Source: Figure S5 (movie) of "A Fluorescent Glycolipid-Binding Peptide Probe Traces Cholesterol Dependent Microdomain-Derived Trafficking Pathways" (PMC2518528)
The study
The authors made a small fluorescent peptide, SBD (sphingolipid binding domain, 25 amino acids derived from the amyloid peptide Aβ), and add it to living cells to follow its uptake and route through the cell, comparing it with markers of known compartments.

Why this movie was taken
It is part of the comparison of SBD with Dextran, a tracer taken up by endocytosis and carried towards lysosomes. The cells are live cultured Drosophila DL-DmBG2-c6 neurons, with no drug treatment described. Green is SBD coupled to Oregon Green (5 µM, 15 min, 25°C); blue is 10 kDa Dextran-Alexa670, given as a short pulse. Both labels mark material the cells have taken up. The grey cell outlines are not explained in the paper; they are probably a transmitted-light image. Single panel. Confocal images were taken every 1 s for 1 min 15 s, after 90 min of chase, and play back at 30 frames per second. No clock or scale bar is visible in the frames supplied.

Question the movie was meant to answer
How do the SBD-carrying and Dextran-carrying vesicles move and relate to each other in space over this time?

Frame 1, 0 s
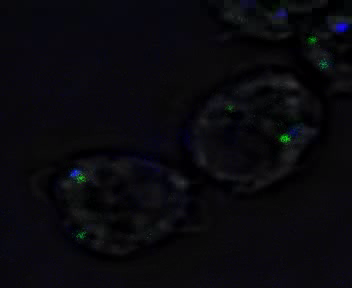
These Drosophila neurons have internalised two cargoes, and 90 minutes into the chase both sit in a handful of discrete vesicles per cell. Dextran is a fluid-phase tracer: it is swallowed with the medium, passes through early and late endosomes and normally ends in lysosomes. SBD is expected to enter differently, by binding sphingolipid-rich plasma membrane and following that membrane inward. Endosomes are carried by motors along the cytoskeleton, and can touch, fuse or exchange content, so the movie asks whether the two cargoes travel together, meet briefly or stay apart.

At this moment they are mostly separate but often close. In each of the two whole cells, one SBD vesicle lies against a Dextran compartment with little overlap, while another SBD vesicle has no visible Dextran partner. The Dextran lies on a different side of the SBD in each pair, which argues against a fixed offset between channels. In the neighbouring cells at the edge of the field, one spot carries both labels, and others carry only SBD or only Dextran.

The pairs could be docked endosomes, separate domains of one organelle, or chance neighbours; a single frame cannot tell. Pairs that move together would favour a physical link.

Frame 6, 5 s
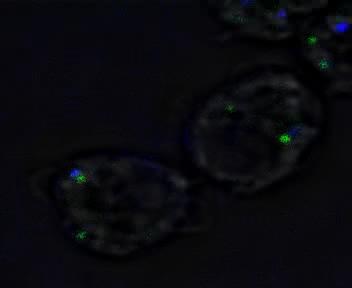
The SBD and Dextran vesicles show no visible movement in these 5 s, but this does not mean that they are resting. The whole picture is almost unchanged, down to the fine grain within the spots and in the empty medium. Living cells recorded afresh each second would not look like that, so video compression is probably holding the first positions. A short motor run, a pause and a tethered organelle would all look the same here, and no conclusion about transport can be drawn yet.

For the same reason, the constant spacing of the pairs in the whole cells is no evidence that the two vesicles are linked. SBD and Dextran remain side by side in those pairs, and the spot carrying both labels in the neighbouring cell keeps both, so no mixing or sorting can be claimed. The Dextran at the edge of the uppermost cell sharpens slightly without gaining total signal, so it is not a vesicle arriving.

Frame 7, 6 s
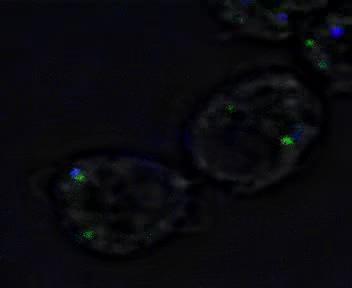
Several vesicles have now shifted, each by its own amount and direction while the cell outlines stay put, so this is intracellular movement rather than drift. The unpartnered SBD vesicle in the lower whole cell moves inward by about its own width, and in the neighbouring cell the bright Dextran compartment shifts nearly as far, toward the SBD vesicles. If these cells are about 10 µm across, that is roughly half a micrometre, which a short motor run or confined jostling could produce.

The upper whole cell's SBD and Dextran shift together by nearly half a spot width in nearly the same direction and stay in contact, the Dextran now stretched alongside the SBD. This is weak first support for a physical link, since shared cytoplasmic movement would look similar. The lower cell's pair barely moves, and no cargo visibly mixes.

Vesicles in separate cells all change in the same frame, which fits positions held by compression and then released. These shifts may therefore have accumulated over several seconds, and no speed can be taken from them.

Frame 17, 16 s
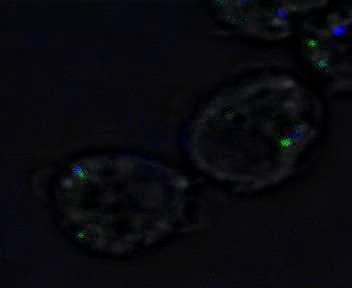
The vesicles keep making short, individual movements, and their reversals look more like confined or back-and-forth motion than sustained transport. The unpartnered SBD vesicle in the lower whole cell, which had moved inward, now returns toward the cell edge by about its own width. Opposing motors or jostling within a cytoskeletal cage could both do this; vesicles carrying both dynein and a kinesin reverse in this way even in a purified system (PMC10662051). Positions refresh together roughly every 5 s, so the motion between is hidden.

In the lower cell's pair, SBD and Dextran both shift by about half a spot width toward the same part of the cell edge, while the nearby lone vesicle goes another way. The pair is not rigid, because the distance between the two centres shrinks from about one spot width to roughly two-thirds. Docked endosomes that can slide would fit, as would two neighbours drifting closer by chance. In the upper cell the pair's gap widens slightly, so its attachment is looser or less certain. That cell's lone SBD vesicle nearly disappears, then a faint signal shows deeper inside, probably the vesicle leaving focus rather than losing cargo.

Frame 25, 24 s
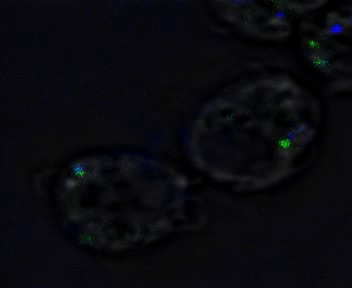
The paired SBD and Dextran compartments stay together but flex against each other, which suits tethered or docked endosomes better than one rigid organelle. In the lower whole cell the two cargoes draw closer and overlap more, although each keeps its own side. This could be the start of content exchange, or simply one vesicle rotating over the other in depth.

In the upper cell the stretched Dextran now resolves into two small spots in a line, the nearer one touching the SBD vesicle. They are probably two neighbouring Dextran endosomes or parts of a tubule, since no splitting is clearly seen. That renewed contact weakens my idea at 16 s that this pair was loosening.

The lone SBD vesicle in the lower cell reverses again, shifting inward about its own width from 21 s, and becomes dim and diffuse, probably from leaving focus or moving during the scan. In the neighbouring cell, the spot carrying both labels looks richer in SBD at 24 s. The main SBD vesicles of both whole cells brighten in the same second, when the whole picture is refreshed, so this is an effect of the recording rather than SBD entering that compartment.

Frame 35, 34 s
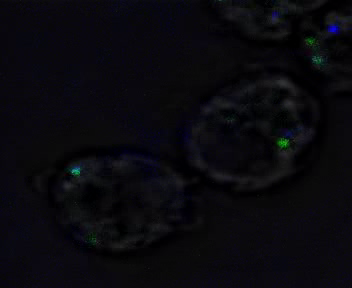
The closely paired SBD and Dextran compartments in the lower whole cell now overlap almost completely. The distance between their centres, already down to less than half a spot width at 24 s, shrinks further in small steps, so the two signals become one compact, double-labelled spot by about 31 s, with only a little Dextran left at its margin at 34 s. This could be fusion or content mixing between docked endosomes, or one vesicle rolling over the other along the optical axis. The gradual approach does not separate these, and lasting overlap would favour fusion. My idea at 24 s that each cargo keeps its own side no longer holds at this resolution.

The upper cell's pair stays in contact without merging, so proximity alone does not lead to mixing. Its outer Dextran spot fades, probably by leaving focus, since the neighbouring cell's Dextran stays bright.

That neighbour's vesicles all shift slightly the same way, as do some cell features, so slight drift may contribute and this is not evidence of linkage. The lower cell's lone SBD vesicle moves the opposite way, deeper along the cell edge, and becomes more compact without brightening, so its movement is its own.

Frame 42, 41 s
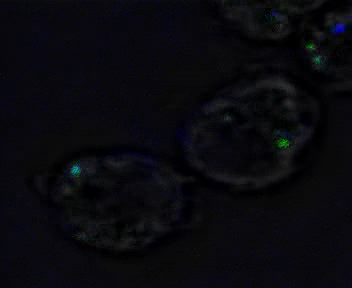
The double-labelled compartment in the lower whole cell has stayed merged for the whole interval, and SBD and Dextran now look more evenly mixed, without the Dextran margin seen at 34 s. A vesicle merely rolling over another should tend to separate again, so this persistence modestly favours fusion or shared content, though stable stacking in depth remains possible.

The upper cell's pair keeps its contact while its Dextran swings from one side of the SBD vesicle to sit more directly over it, and becomes dimmer and more diffuse. That again suits a flexible tether, with no clear mixing.

In the neighbouring cell, between 40 and 41 s, the SBD-only vesicle moves by about half its width toward the nearly stationary double-labelled compartment, while the bright Dextran vesicle shifts away. Opposite directions rule out drift here. The two SBD-carrying compartments now nearly touch, perhaps the start of docking. The lower cell's lone SBD vesicle, sharp and bright until 40 s, abruptly becomes a faint smear that reaches back toward its earlier place, so it has probably moved, or left focus, rather than lost its cargo.

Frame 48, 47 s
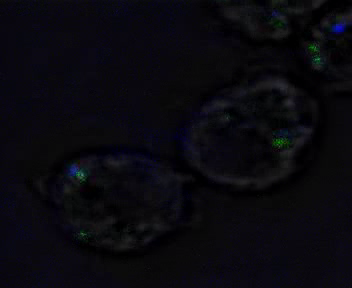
The merged compartment in the lower whole cell separates again: by 46 s its Dextran lies toward the cell edge and its SBD deeper inside, still touching, and at 47 s they are side by side about one spot width apart, as they were at the start. The persistence I read at 41 s as favouring fusion is therefore better explained by two vesicles stacked in depth, especially as compression held positions almost fixed until 45 s. The SBD spot still looks pale, as if it holds some Dextran, so a brief "kiss-and-run" exchange, known between late endosomes and lysosomes in mammalian cells (PMC8186482), remains possible.

In the neighbouring cell, the SBD-only vesicle and the double-labelled compartment now touch, which strengthens the suggestion of docking, but they remain two spots. The upper cell's SBD vesicle broadens sideways beside its faint Dextran, probably from moving during the scan. The lower cell's lone SBD vesicle becomes distinct again about its own width from where it was sharp at 40 s, back near its position at the start. It has reversed once more, so its smear at 41 s came at least partly from movement, and its motion looks confined to a short stretch of the cell edge.

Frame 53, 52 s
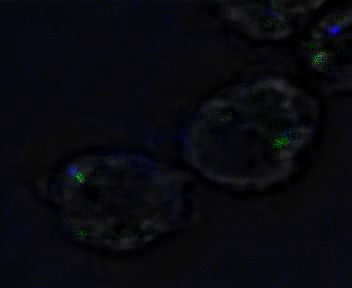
The two SBD-carrying compartments that touched in the neighbouring cell have become one main signal, possibly by fusion or one sliding over the other. They stay separate until 50 s. At 51 s the SBD-only vesicle drops to a faint remnant near its old place, while the formerly double-labelled compartment looks broader and richer in SBD. Transfer of SBD would fit, but so would the first vesicle leaving focus, and compression leaves blocky traces exactly here. Since the lower cell's merger reversed, this one also needs to last before it counts as fusion.

In that lower cell, SBD and Dextran remain touching side by side, and the SBD spot loses its pale tint from 48 s onward. The tint was therefore probably residual overlap or compression, which weakens the kiss-and-run exchange I suggested at 47 s; docking without lasting mixing fits better.

The upper cell's Dextran shifts slightly toward the cell edge but keeps contact with its SBD vesicle, again like a flexible tether.

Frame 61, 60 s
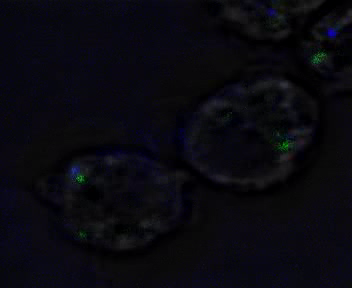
The neighbouring cell still shows one continuous SBD signal about 9 s after its two signals joined, and the faint remnant seen at 52 s is gone by 55-56 s. That remnant was therefore probably a compression trace. The joined signal has grown to roughly twice the area of either earlier spot and is drawn out, and the SBD of the two vesicles together is nearly the same as before they joined. The SBD-only vesicle has thus probably not left focus but come to lie against or over the double-labelled compartment. Fusion and close docking would both conserve the signal, and the drawn-out shape slightly favours two vesicles side by side. The bright Dextran vesicle steps back toward it around 56 s without making contact, another reversal rather than directed transport.

In the lower whole cell, SBD and Dextran each shift by less than a third of a spot width and stay side by side, with no new mixing, which again fits docking or close neighbours. The upper cell's SBD vesicle moves about half its width toward the cell edge, while its faint Dextran spreads along the inner side with a weak SBD signal beside it. The two still touch, though the Dextran is now too dim to trace confidently.

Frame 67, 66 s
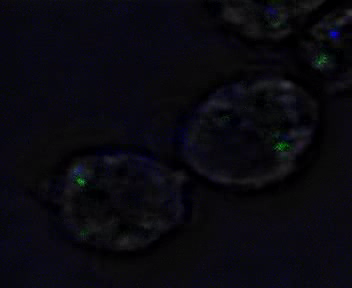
The two SBD signals that joined in the neighbouring cell at 51 s may not have fused. The signal, already drawn out at 60 s, resolves from 61 s into two lobes, a paler one that probably still holds some Dextran and another richer in SBD, before shortening somewhat at 66 s. Two docked compartments turning in and out of line would look like this, although one elongating organelle with separate domains also fits. Complete mixing of their contents is therefore unlikely. The bright Dextran vesicle remains apart, and its last small step matches that of the SBD spot, so shared cytoplasmic movement or slight drift could explain it.

In the lower whole cell, the Dextran swings inward and comes to lie more directly on the edge-facing side of its SBD partner, still touching and dimmer, as a flexible tether would allow. The lone SBD vesicle fades, probably leaving focus again. The upper cell's SBD hardly moves, and its Dextran is too faint to test the tether further.

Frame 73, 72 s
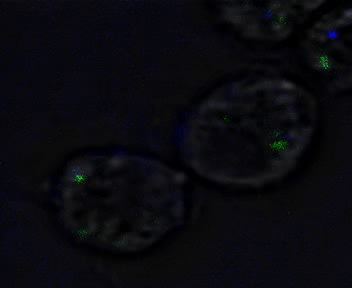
The SBD and Dextran compartments keep their close but mostly separate arrangement to near the end of the recording, which fits docked endosomes better than fused ones. In the upper whole cell, the Dextran is a small distinct spot again from about 69 s, still beside its SBD partner and on the side facing the cell edge. Its dimming at 66 s was therefore probably loss of focus or compression rather than detachment, and the tether idea survives. In the lower whole cell, the SBD moves slightly toward the cell edge and the faint Dextran stays against it.

In the neighbouring cell, the single SBD compartment narrows and lengthens at 71-72 s while the bright Dextran vesicle shifts slightly the other way, so the shared movement I suggested at 66 s does not hold. No separate Dextran-rich lobe shows, so fusion there remains unresolved. In the uppermost cell, SBD and Dextran now lie side by side, moving in different directions. Most shifts appear together at 71-72 s, so their true speeds are unknown.

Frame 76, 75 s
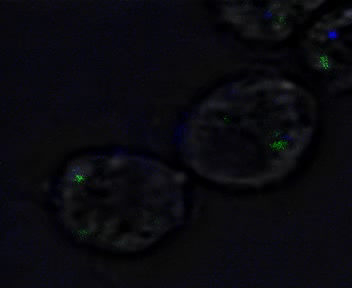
The SBD and Dextran vesicles show no visible change from 72 to 75 s, and every pair keeps its spacing and orientation. Because even the grain within the spots repeats, compression is probably holding the last refreshed positions, so this stillness says nothing about whether the vesicles have paused.

The recording therefore ends with the two cargoes still mostly in separate compartments. In both whole cells a Dextran compartment lies beside an SBD vesicle at almost the same distance as at the start. Over 75 s these pairs shifted, swung and once overlapped without parting for good, which docked or tethered endosomes would do. However, each of these vesicles also stayed within about one and a half spot widths of where it began, so two unconnected neighbours, each confined, would remain close too. The one clear merger reversed, and the joining of two SBD signals in the neighbouring cell is unresolved, so lasting fusion is not shown. SBD probably reaches Dextran-containing compartments only partly by this chase time, but without a lysosomal marker their identity stays open.

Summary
These Drosophila neurons carry two internalised cargoes 90 minutes into the chase. Dextran enters with fluid and SBD probably with sphingolipid-rich membrane. Each cell holds only a few labelled compartments, mostly SBD-rich or Dextran-rich, often side by side.

The vesicles made short shifts and reversals of about their own width, with no clear long-range run. This suggests confined organelles, although compression refreshed positions in steps of about 5 s and hid the motion between. The lower whole cell's lone SBD vesicle shuttled repeatedly along a short stretch of cell edge.

In the lower whole cell, the centres of a neighbouring SBD–Dextran pair drew together from 0 to 24 s, overlapped almost completely at about 31–41 s and were side by side again at 47 s. The upper whole cell's pair changed orientation and swung back but stayed close, though its Dextran was sometimes too faint to follow. In the neighbouring cell, an SBD-only and a double-labelled compartment approached at 41 s and formed one continuous signal from 51 s, drawn out at 60 s and two-lobed from 61 s. Their combined SBD was nearly unchanged at 60 s, so neither had simply left focus. Reversible contact fits best; lasting fusion was not shown.

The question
The movie answers partly. SBD and Dextran vesicles move little, back and forth, and are usually adjacent rather than mixed. The whole cells' pairs end at almost their starting distance, and the frames at 31–47 s show overlap that reverses. The double-labelled spot in the neighbouring cell at 0–41 s shows that both signals can coincide, while lone SBD vesicles and a separate bright Dextran vesicle show that many do not.

Physical attachment is possible, not shown. Steps within a pair match no better than steps of some vesicles in different cells, and each paired vesicle stays near its start anyway. There are few pairs, one optical plane and no lysosomal marker. Oregon Green is also pH-sensitive (PMC2632630), so SBD in acidic compartments may be under-represented. Compression prevents reliable speeds or pause times.

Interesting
1. The pairs swing without parting. A Dextran placed at random in each whole cell would lie this close to an SBD vesicle only about 3–6% of the time, but endosomes often cluster without touching. Membrane contact sites, shared anchoring or crowding could do this. I am moderately confident of the proximity, not of a tether. Fast volumetric imaging, comparison with randomised vesicle positions and tether knockdown would test it.

2. The double-labelled compartment in the neighbouring cell loses more than half its Dextran signal by 75 s. The Dextran in separate compartments also falls, by about 45% in the bright neighbour and 60–75% in the whole cells' pairs, so bleaching or focus loss explains this more simply than sorting of Dextran away from SBD. My confidence in sorting is very low. Uncompressed z-stacks with a bleaching control, plus Rab7 and lysosomal markers, would help.

3. The lower whole cell's outer edge carries a small protrusion, rounded at 0 s, more pointed around 48–71 s and reduced to a small bump at 72 s. The whole picture was refreshed at 72 s, so it may have shrunk gradually before then. It may be a retracting bleb or process. I am fairly unsure, because contrast is poor; membrane and actin labels would tell.

